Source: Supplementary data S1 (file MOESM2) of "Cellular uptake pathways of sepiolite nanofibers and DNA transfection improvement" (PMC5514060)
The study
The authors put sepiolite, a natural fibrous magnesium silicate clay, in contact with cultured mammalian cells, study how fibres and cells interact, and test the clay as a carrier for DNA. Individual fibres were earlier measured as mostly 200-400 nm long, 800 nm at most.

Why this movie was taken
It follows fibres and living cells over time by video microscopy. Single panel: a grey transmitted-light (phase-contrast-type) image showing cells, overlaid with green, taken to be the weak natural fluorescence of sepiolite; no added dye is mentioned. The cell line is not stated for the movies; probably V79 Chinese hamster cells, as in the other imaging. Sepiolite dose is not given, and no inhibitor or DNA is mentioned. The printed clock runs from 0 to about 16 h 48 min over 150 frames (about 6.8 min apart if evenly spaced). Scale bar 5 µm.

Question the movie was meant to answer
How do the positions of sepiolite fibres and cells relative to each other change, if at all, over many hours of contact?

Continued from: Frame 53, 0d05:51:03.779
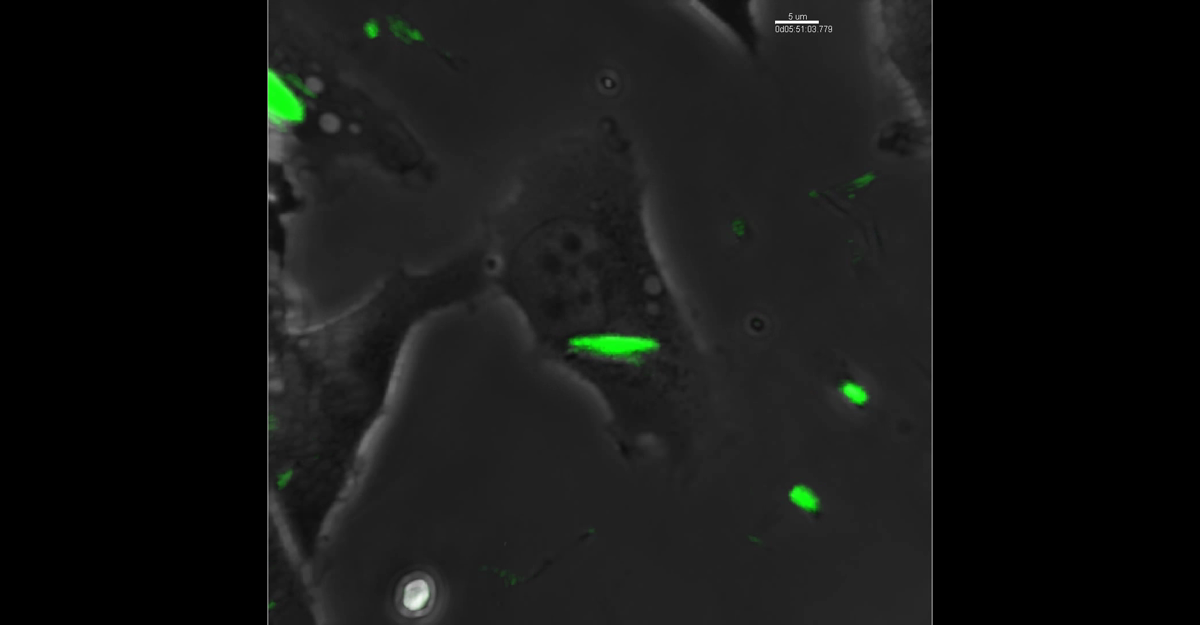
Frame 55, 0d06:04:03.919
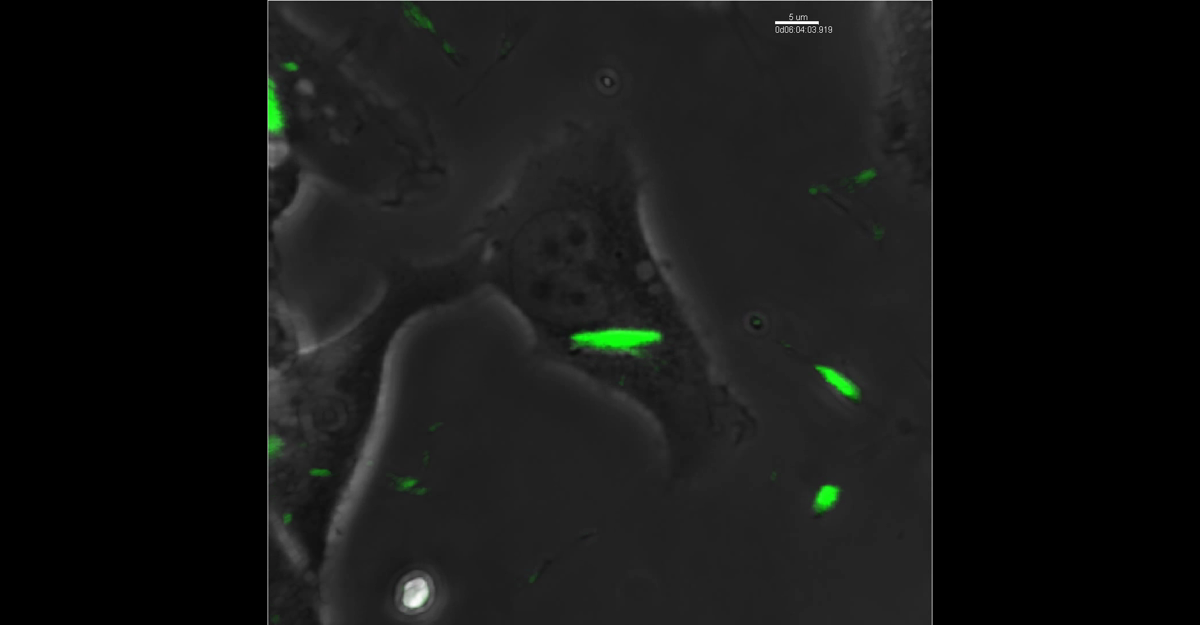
The partner cell redirects the rear protrusion it has just formed. One flank, facing the notch, draws back by up to about 5 µm and becomes a smooth concave edge, mostly by 5:57. By 6:04 dark ruffles have appeared at the opposite corner, toward the free bundles but still several micrometres short of them. Local actin assembly has probably moved along the edge while contraction smooths the quiet flank. The nucleus turns roughly another 15 degrees, yet the bundle shifts only about 0.5 µm and tilts less than 5 degrees. Nearby free bundles move without cell contact: one swings widely and another shifts about 2.5 µm by 5:57. This again supports restraint by the cell, but not uptake.

The cell carrying the large clay mass replaces its pointed protrusion with a broader ruffled margin. Its pale vesicles become smaller or fainter, as maturing macropinosomes do in other cells, though loss of focus could look similar. The mass partly leaves view. The second rounded neighbour keeps flattening.

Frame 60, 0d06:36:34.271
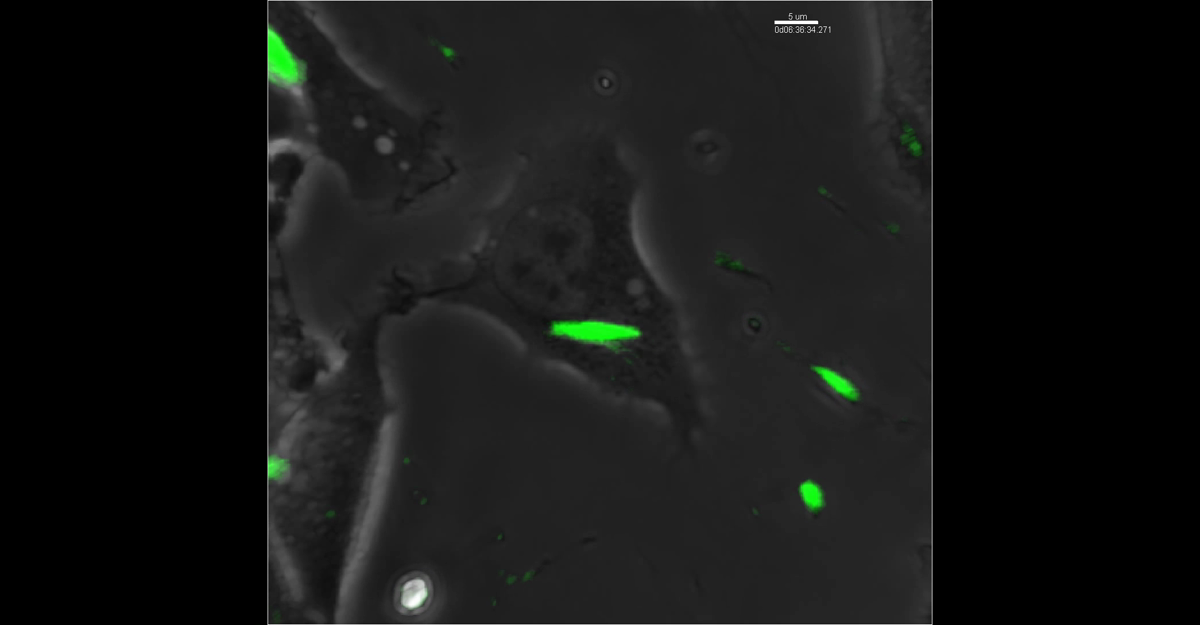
The partner and adjoining cells are pulling their shared connection thin without breaking it. The arm between them narrows from 4-5 µm to a straight strand about 1 µm wide by 6:23, as expected if contraction empties it while adhesion holds both ends. Ruffles then appear on the partner's facing margin at 6:30 and, by 6:36, at the strand's far end, so actin assembly probably restarts there.

The partner briefly spreads its rear lamella again at 6:17, then withdraws it to a narrow tip, drawing one corner in by about 6 µm. Its nucleus shifts roughly 1.5 µm toward the adjoining cell and the bundle 2-2.5 µm, mostly after 6:17. Both probably follow the cell's contraction, the clay staying coupled while the cell retreats from the free bundles.

The cell with the large clay mass shows pale vesicles clustered behind its ruffles at 6:10 and scattered deeper afterward, strengthening the case for macropinocytosis, still without clay signal inside them. A clump appears over the respreading neighbour from 6:30; how it arrived, and whether it is inside, is unresolved.

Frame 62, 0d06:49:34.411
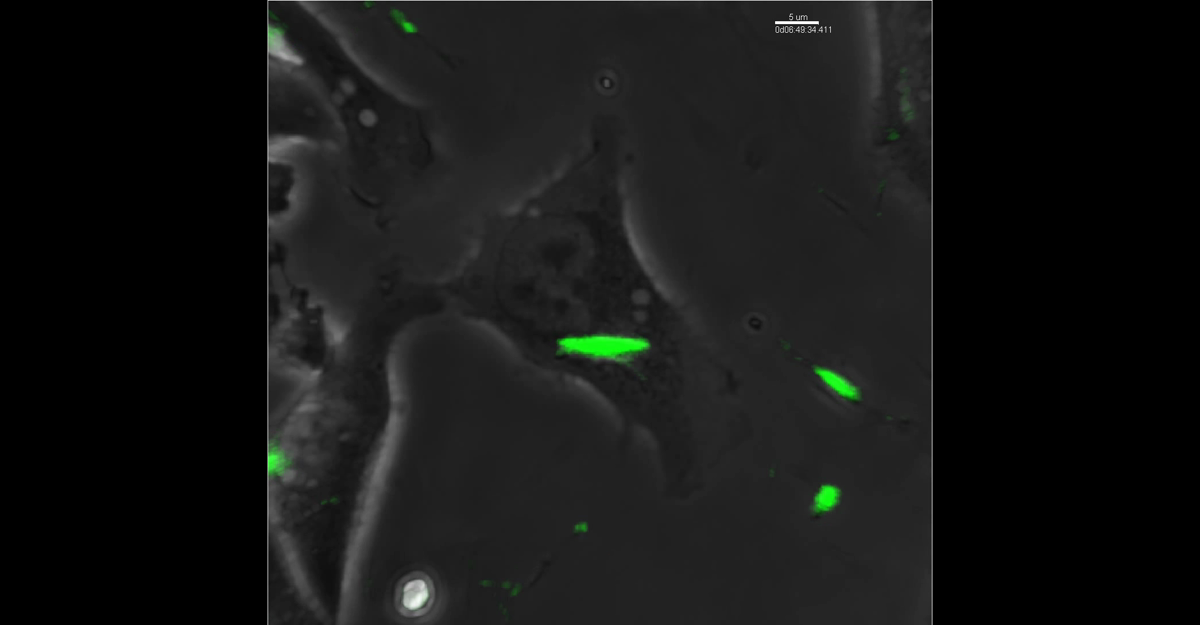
The partner cell shifts its protrusive activity back to the former rear. There it spreads a thin, faintly bordered lamella about 6 µm onto bare substrate, visible by 6:43 and ruffled by 6:49, but still several micrometres short of the free bundles. Meanwhile its old front briefly ruffles, then narrows to a point as one flank draws in by several micrometres. Actin assembly probably dominates in the lamella and contraction at the flank.

The clay moves nearly 2 µm toward the new lamella, about equally in each half of the interval, while the nucleus moves roughly 1.5 µm almost entirely after 6:43. The bundle again moves independently of the nucleus, probably through the cortex or surrounding cytoplasm; uptake remains unproven.

The strand to the adjoining cell stays thin at 6:43, then refills to an arm about 3 µm wide, so its thinning was reversible rather than a prelude to separation. The clay-carrying neighbour withdraws its ruffled edge as its large mass largely disappears from view.

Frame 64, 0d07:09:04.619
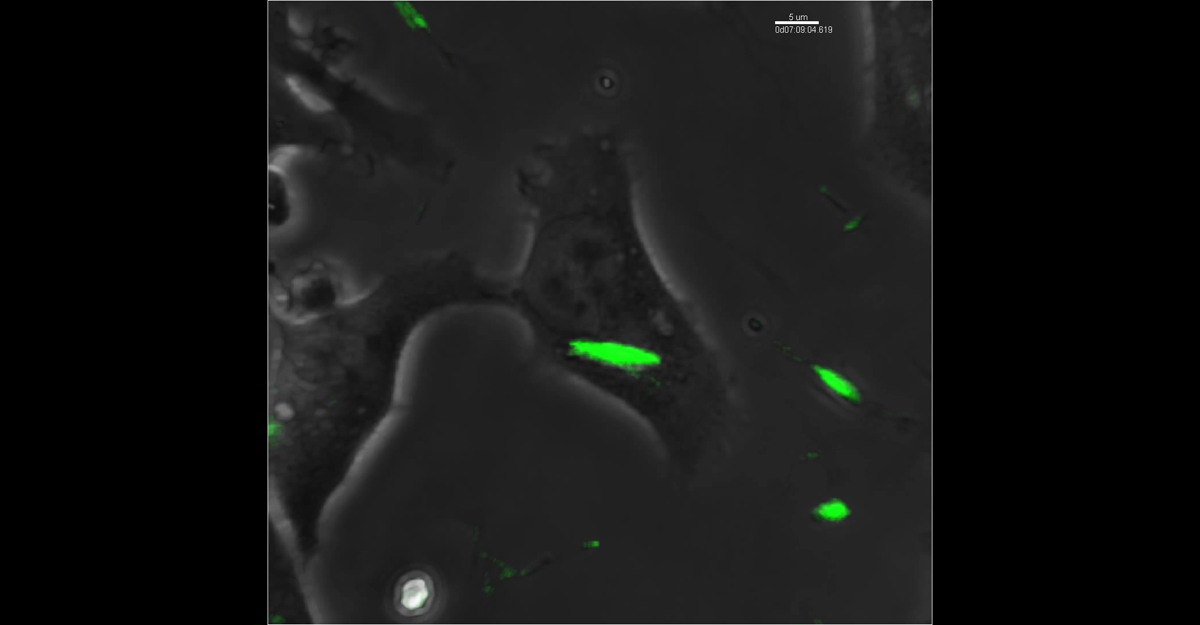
The partner cell now works both ends: it holds its rear lamella on bare substrate and rebuilds protrusion at the old front. That pointed front broadens into dark ruffles by 6:56, then forms a wide, folded edge with pale round structures behind it by 7:09. Meanwhile the flank facing the adjoining cell draws in by about 6 µm, probably through contraction, leaving a longer arm about 3 µm wide that still joins them.

The bundle moves about 2 µm toward the rear lamella by 6:56, then barely shifts as its tilt reaches about 10 degrees. The nucleus moves about 3 µm away from the adjoining cell, mostly after 6:56. This different timing again argues that the surrounding cytoplasm or cortex, not the nucleus, holds the clay. Its faint wisp still follows it, while small free clay drifts or disappears unaided; uptake remains unproven.

The adjoining cell retracts its lower margin by about 4 µm. The clay-carrying neighbour's large pale vesicle is no longer visible, through maturation or loss of focus.

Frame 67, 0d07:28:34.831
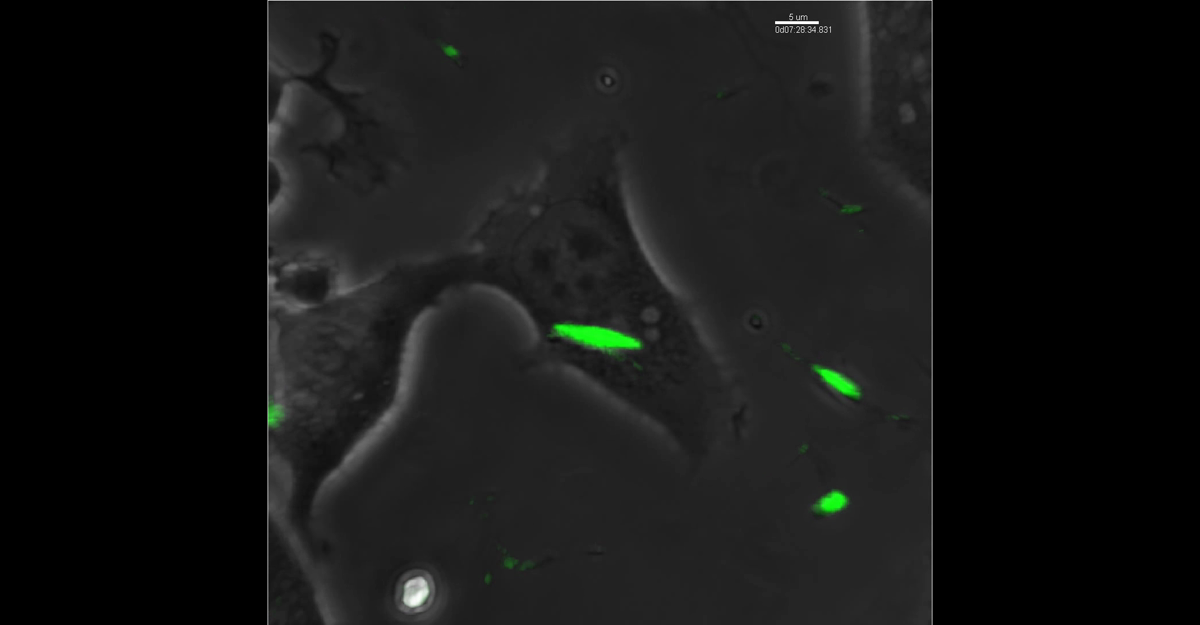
The partner cell shifts protrusion from its old front to the flank facing the adjoining cell, the flank it had just pulled in. Ruffles are there by 7:15, and most of the roughly 6 µm advance follows by 7:22, while the old front narrows to a point. Local Rac-driven actin assembly probably moved along the edge, so the earlier contraction was temporary. The flank fills the corner and thickens the connecting arm to about 4 µm.

The bundle moves about 2.5 µm toward the arm, mostly by 7:22, and the nucleus roughly 1-2 µm toward the old front. The clay probably follows the reshaping cortex or cytoplasm; one end now lies close to the notch-side margin. Two pale vesicles, up to about 2 µm wide, persist beside it without clay signal, possibly macropinosomes.

The rear lamella ruffles but remains well short of the free bundles, one of which turns and returns unaided. The clay-carrying neighbour replaces a spike with branched, folded ruffles.

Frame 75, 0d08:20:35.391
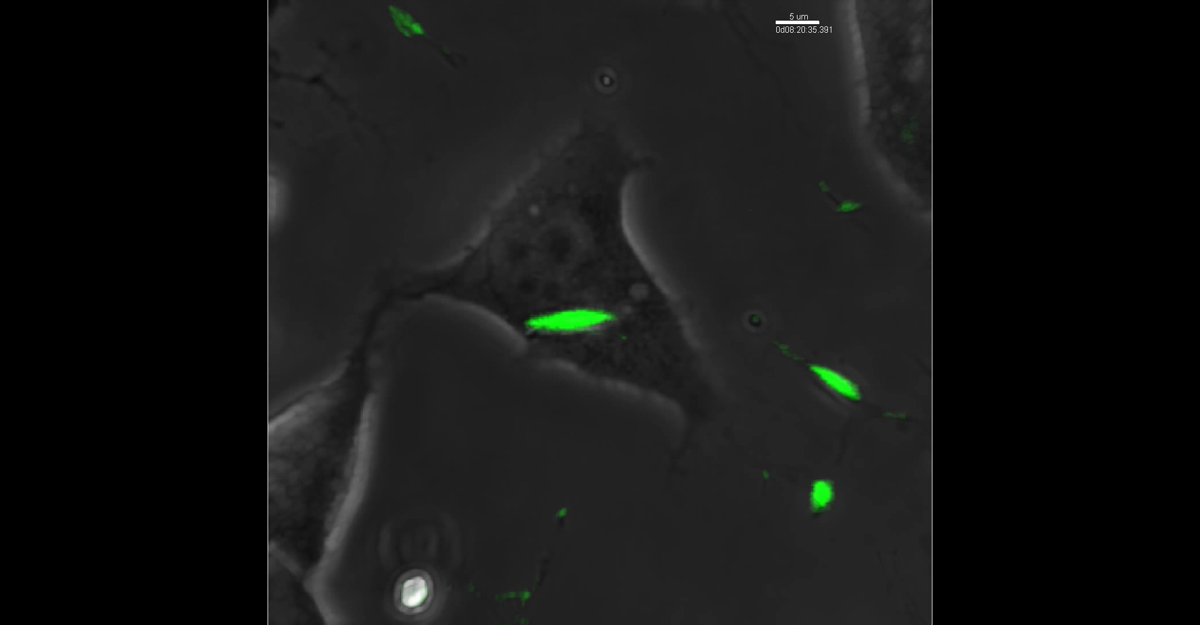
The partner cell lets its connection to the adjoining cell thin almost to nothing without breaking, then rebuilds it. The adjoining cell rounds up and withdraws its upper margin by more than 10 µm, stretching the arm to a strand about 1 µm wide by 7:54. Ruffles dot the strand at 8:01, and by 8:20 its partner-side base is again a broad wedge. Adhesion probably held under contraction until actin assembly and cytoplasm refilled it.

The partner's rear lamella sends out a finger by 7:35, then narrows back. Its nucleus moves about 3 µm toward the arm and the bundle about 3.5 µm, both almost entirely after 8:01. The bundle turns by about 20 degrees from 7:41 to 8:14, so its turn starts before this shift and overlaps only the first part of it. Rear contraction could drive the shared move, so clay and nucleus can travel together without being tied; uptake remains unproven.

The clay-carrying neighbour's ruffles collapse into a bulb-tipped process by 7:48, which then thins, suggesting retraction. Faint clay appears over the cell at the opposite field edge, inside or on top.

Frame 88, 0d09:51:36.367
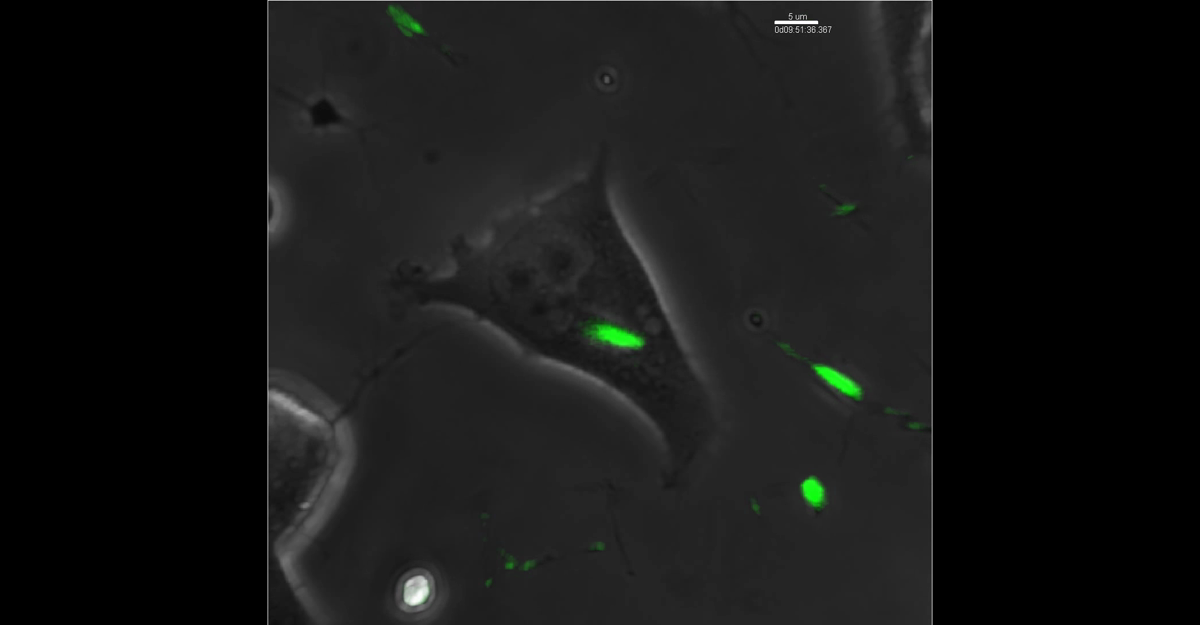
The partner and adjoining cells now nearly separate. Their arm thins, refills at the partner's side by 8:59, then shrinks to a beaded thread by 9:19. By 9:51 the thread is fainter and its link to the partner unclear. The adjoining cell is compact and bright-edged, so contraction probably emptied the arm, leaving an adhesive retraction fibre. The partner pulls its side in by 9:19, then pushes out ruffles there by 9:32.

The nucleus, bundle and a pale vesicle all shift 3-4 µm toward the rear lamella between 8:33 and 8:46, as expected if cytoplasm flows into that spreading end. Afterward they diverge: by 9:19 the bundle moves back about 3 µm while the vesicle barely moves. The bundle turns roughly 20 degrees, dims and appears shorter, most at 9:32, then partly rebrightens. It has probably tilted in depth; loss of material or engulfment is not shown.

A clay particle in the notch at 8:33 soon vanishes without cell contact. The opposite-edge cell withdraws its margin by 9:51.

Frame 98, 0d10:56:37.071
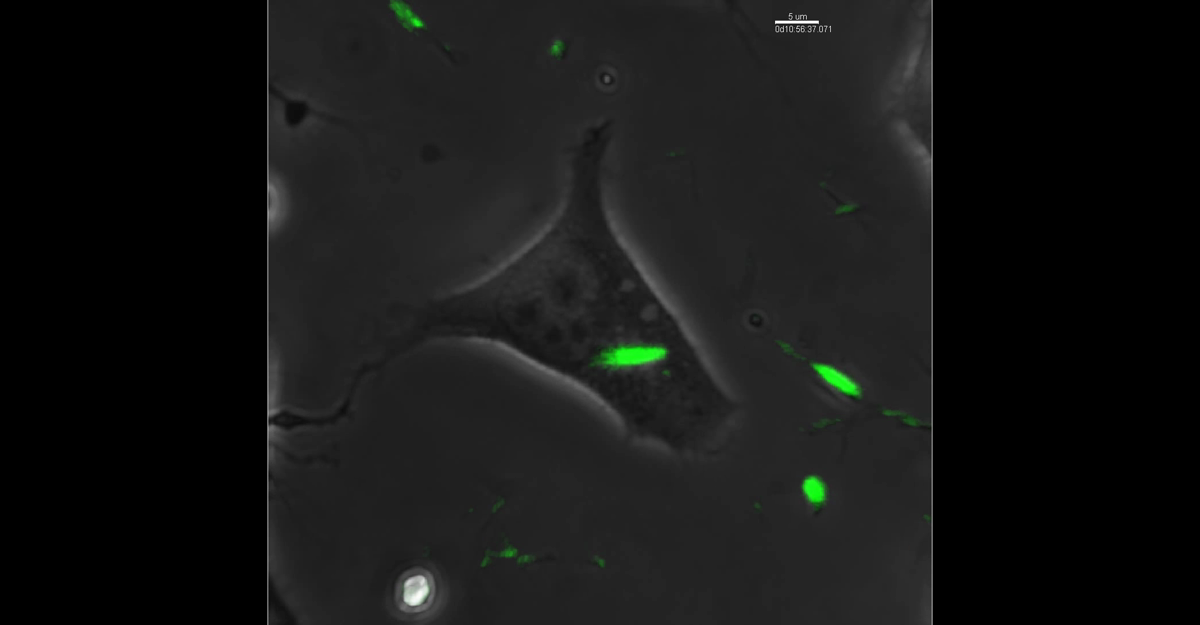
The partner cell repairs rather than loses its connection to the adjoining cell. It draws back almost to the thread at 10:04, then rebuilds a tapered arm by 10:11 and a thicker, continuous strand from 10:24. My "nearly separate" was premature: adhesion probably held until protrusion refilled the arm. Meanwhile the adjoining cell rounds to a bright-edged body by 10:04 and shows radial retraction fibres by 10:11 before leaving view. That fits mitotic rounding or partial detachment, with the strand as one of its remaining anchors.

The partner's old front spreads broadly by 10:11, withdraws by 10:24, then extends a ruffled process from 10:30. Smooth concave flanks now link three arms, suggesting contraction between adhesive ends.

The nucleus and bundle move together: 1-2 µm toward the old front by 10:11, back about 2.5 µm by 10:24, then, after 10:43, again toward the widening rear. Whole-cell contraction and cytoplasmic flow could drive both. The nearest pale vesicle ends displaced under 1 µm, so it is not coupled to the clay. The bundle levels and turns 20-25 degrees, lengthening and brightening again, consistent with reversed depth tilt. A faint speck follows it, perhaps sharing its membrane patch or compartment; uptake remains unproven.

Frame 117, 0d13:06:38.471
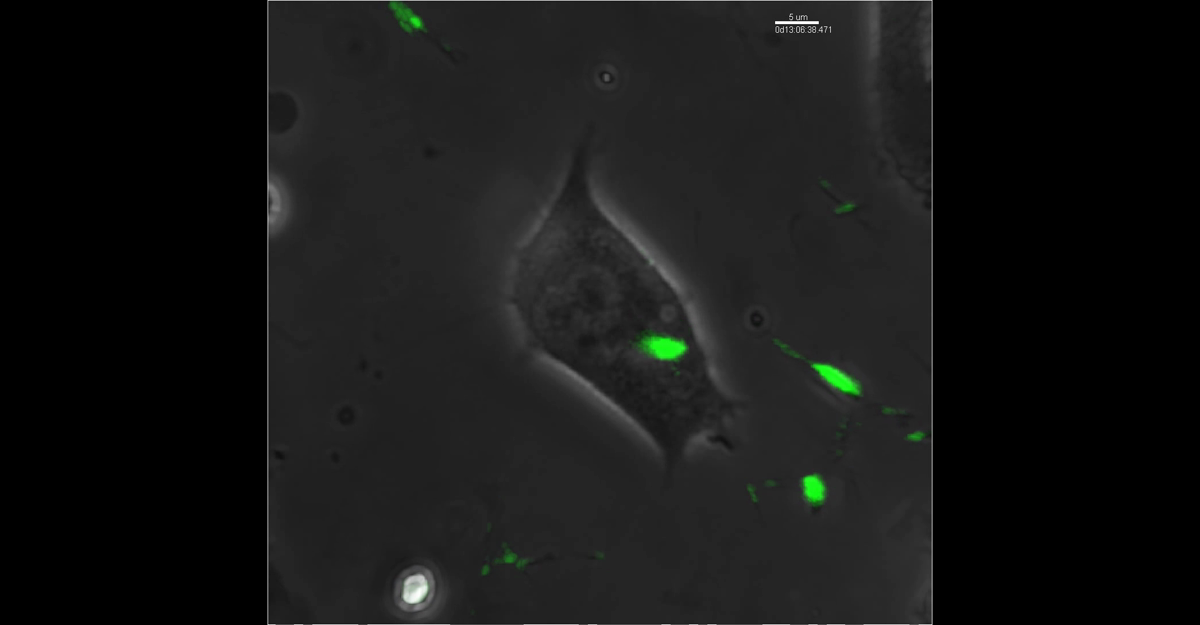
The partner cell finally loses its visible link to the adjoining cell, so the repaired connection I described was temporary. Its arm shrinks to a thread by 11:16, and by 11:35 only a detached strand remnant remains. The partner then pushes a broad, ruffle-tipped arm back that way by 12:21, but pulls it in by roughly 15 µm within 26 min. It ends as a narrow spindle with a thin old front and a ruffled, pointed rear, probably as contraction overcomes weakly anchored protrusion.

Clay, nucleus and pale vesicle all drift toward the regrowing arm (the bundle about 6 µm after 11:35) and return as it withdraws. This favours bulk cytoplasmic or cortical flow, qualifying the vesicle's earlier independence. The bundle comes 3-4 µm nearer the vesicle by 12:47. It shortens, lengthens and shortens again, so depth tilt is likelier than breakdown.

The large free bundles barely move, while a small free clump vanishes untouched. The bundle stays within the cell outline, but uptake remains unproven.

